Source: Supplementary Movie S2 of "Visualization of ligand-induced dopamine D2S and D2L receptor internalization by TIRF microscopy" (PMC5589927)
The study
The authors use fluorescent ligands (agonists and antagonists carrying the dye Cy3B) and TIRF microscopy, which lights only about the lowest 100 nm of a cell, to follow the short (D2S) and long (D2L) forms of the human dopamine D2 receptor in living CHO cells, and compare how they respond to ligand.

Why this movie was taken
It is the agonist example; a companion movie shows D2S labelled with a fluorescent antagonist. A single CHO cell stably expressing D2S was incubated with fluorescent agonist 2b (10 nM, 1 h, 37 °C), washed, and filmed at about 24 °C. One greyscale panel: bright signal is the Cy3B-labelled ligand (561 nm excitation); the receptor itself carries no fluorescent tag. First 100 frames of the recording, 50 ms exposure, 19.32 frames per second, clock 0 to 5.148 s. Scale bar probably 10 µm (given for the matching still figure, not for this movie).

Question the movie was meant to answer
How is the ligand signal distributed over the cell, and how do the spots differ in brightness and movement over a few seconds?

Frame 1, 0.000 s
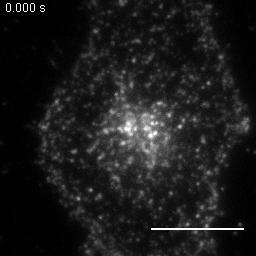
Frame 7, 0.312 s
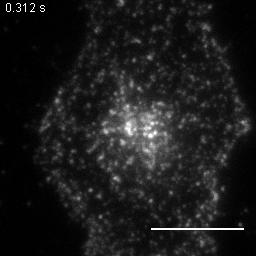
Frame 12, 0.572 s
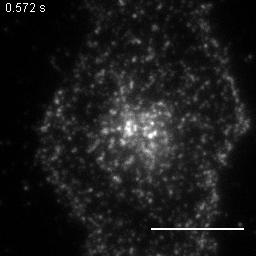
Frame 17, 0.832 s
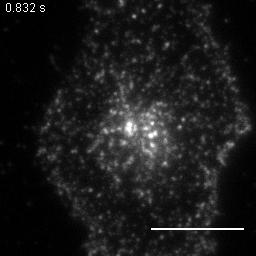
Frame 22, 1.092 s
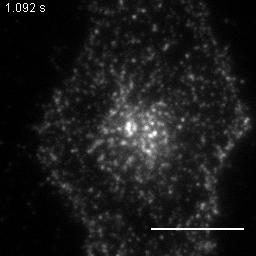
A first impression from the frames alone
Lasting strands leave the pool in several directions, like a loose aster. Seen: the rod keeps one line throughout; on the pool's upper-left side a column of short streaks, sometimes two side by side, recurs from the first frames to the end; a strand below the right-hand group is seen in the first second, again around 3.5 s, and from about 4.1 s onward. They point roughly away from the pool. The notes treat them separately. Known: in many cells recycling endosomes cluster around the centrosome and extend tubules along microtubules. Inference: the pool may be a pericentrosomal recycling compartment, with tubules dipping into the evanescent field. Radial membrane folds, or receptors corralled along actin bundles, could give the same geometry.

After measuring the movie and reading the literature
Lasting ligand streaks, but no proven aster
In one cell given a glowing dopamine-receptor activator, one clear rod and some weaker streaks of ligand last five seconds near the bright central pool, but they neither clearly radiate from one centre nor, as a set, exceed what chance rows of spots can give.

The tests needed to name these structures were not possible: this cell was not quenched, and no recycling, microtubule or centrosome marker was imaged. The tests that could be run mostly go against the aster.

After an hour with fluorescent agonist, this one CHO cell has a bright central pool. A rod about 2 um long lies to its left, a column of streaks above and a strand below. All four measured streaks (the column has two) stay above their flanks in 100 of 100 frames, so the lower one is not intermittent, although it strengthens late. There is no drift.

Are they lines, or spots that happen to fall in rows? I rebuilt the averaged image from 722 point-like spots and displaced them at random. The 80 surrogates contained as many lines as the cell (13.4 against 10). The rod is unusual at its own place (p=0.025), but an equally strong line appeared somewhere in 17.5% of surrogates; the other strands are unremarkable. This test may be harsh, since overlapping spots can pile up, but only the rod remains a candidate for a continuous structure.

Do they radiate? Orientations are more radial than shuffled angles (p=0.007), and planted rods are detected. But a pool that dims outward favours radial lines. With texture rotated in tiles on the same haze, p is 0.13 at the chosen centre and 0.091 allowing for centre choice. The axes do not meet, and the one other cell with a pool (S3) shows no radial order. The aster is unproven, not disproved.

The best reading of the rod is a tubular or elongated endosome carrying agonist and receptor (about 45%), against a row of separate spots (about 35%) or a surface fold or lane (about 15%). In S3, a pool and one elongated object survive borohydride, which erases surface dye; yet lines there are no more frequent than in displaced spots (21 against 19.8). The rod region shows no net bleaching while the periphery dims, which is suggestive only. The antagonist movie has no pool and no comparable rod by eye.

That the pool is a recycling compartment at the centrosome, with tubules on microtubules, is inference only. Internalised D2 receptors can go to lysosomes.

The paper prints the rod in Fig. 1d and reports puncta and internalised compartments, not strands or geometry. The nearest opened paper shows Rab11 tubules longer than 2 um around a perinuclear pool with another cargo. What is left as new is one possible D2-agonist example: low interest until the same cell is filmed, quenched and stained.

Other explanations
1) Chance or ordered rows of separate near-stationary endosomes or receptor spots: about 35% for the rod, and the better default for the column, side streak and lower strand. For: spots re-render all of them and surrogates make as many lines; the column kymograph is discrete traces. Against: rod continuity and local p=0.025. 2) Surface receptors along basal folds, retraction fibres or actin-bounded lanes: about 15%. For: S2 was not quenched. Against: no similar rod in S1 by eye; rod region does not bleach net while periphery does, though exchange or local gain could explain that. 3) Imaging artefact: about 5%. Codec 8-pixel blocking is real (edge differences 5.2-5.4 against ~4.0) and may make horizontal rows in the pool, but not a diagonal rod; no drift. For the aster geometry, chance plus pool-gradient bias is the default (p=0.091). Lysosomal instead of recycling identity is open, since D2 receptors go to lysosomes after endocytosis.

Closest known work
Nearest opened: PMC4520680 (passages): EHD3 and Rab11 in tubules longer than 2 um around a perinuclear recycling pool in COS-7; same proposed architecture, but fixed, marker-identified and another cargo. Left as new: only a possible D2-agonist-loaded example, n=1 rod. PMC5589927 (source, opened): same cell and puncta, no tubule or geometry analysis. PMC5179261 (passages): automated tubule counting with 2 um cutoff; not D2. PMC2824829 (passages): internalised D2 sorted to lysosomes; argues against assuming recycling. PMC5018964 (opened, keyword search found nothing): same group's work on D2 dimers at the surface. PMC3924264 and PMC5732320 (abstracts only): GPCRs in divergent endosomes. No D2-ligand tubule report was found among open titles and abstracts.

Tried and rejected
First oriented-filter test: no radial bias, p about 0.17, but it missed the visible lower strand, so it is not counted as a negative. Continuity detector: p 0.003-0.03 against uniform angles, but 0.05-0.13 against random centres; its planted control in S2 was uninformative (0.29 against 0.27) and was repeated in S1, where it worked. At the pool's brightest pixel (150,131) shuffle p was 0.047 (15-55 px) and 0.105 (15-75 px). The encouraging values weakened once the pool gradient was in the null. A random-spot surrogate gave too few lines to compare. My earlier reading that strands exceed chance as lines rested on random segments; the displaced-spot test does not support it except locally for the rod, so I lowered it. Directed motion along the upper column was suggested by a kymograph slope, but trackers found no clear transport. The arc at x about 165 was not significant, p=0.06.

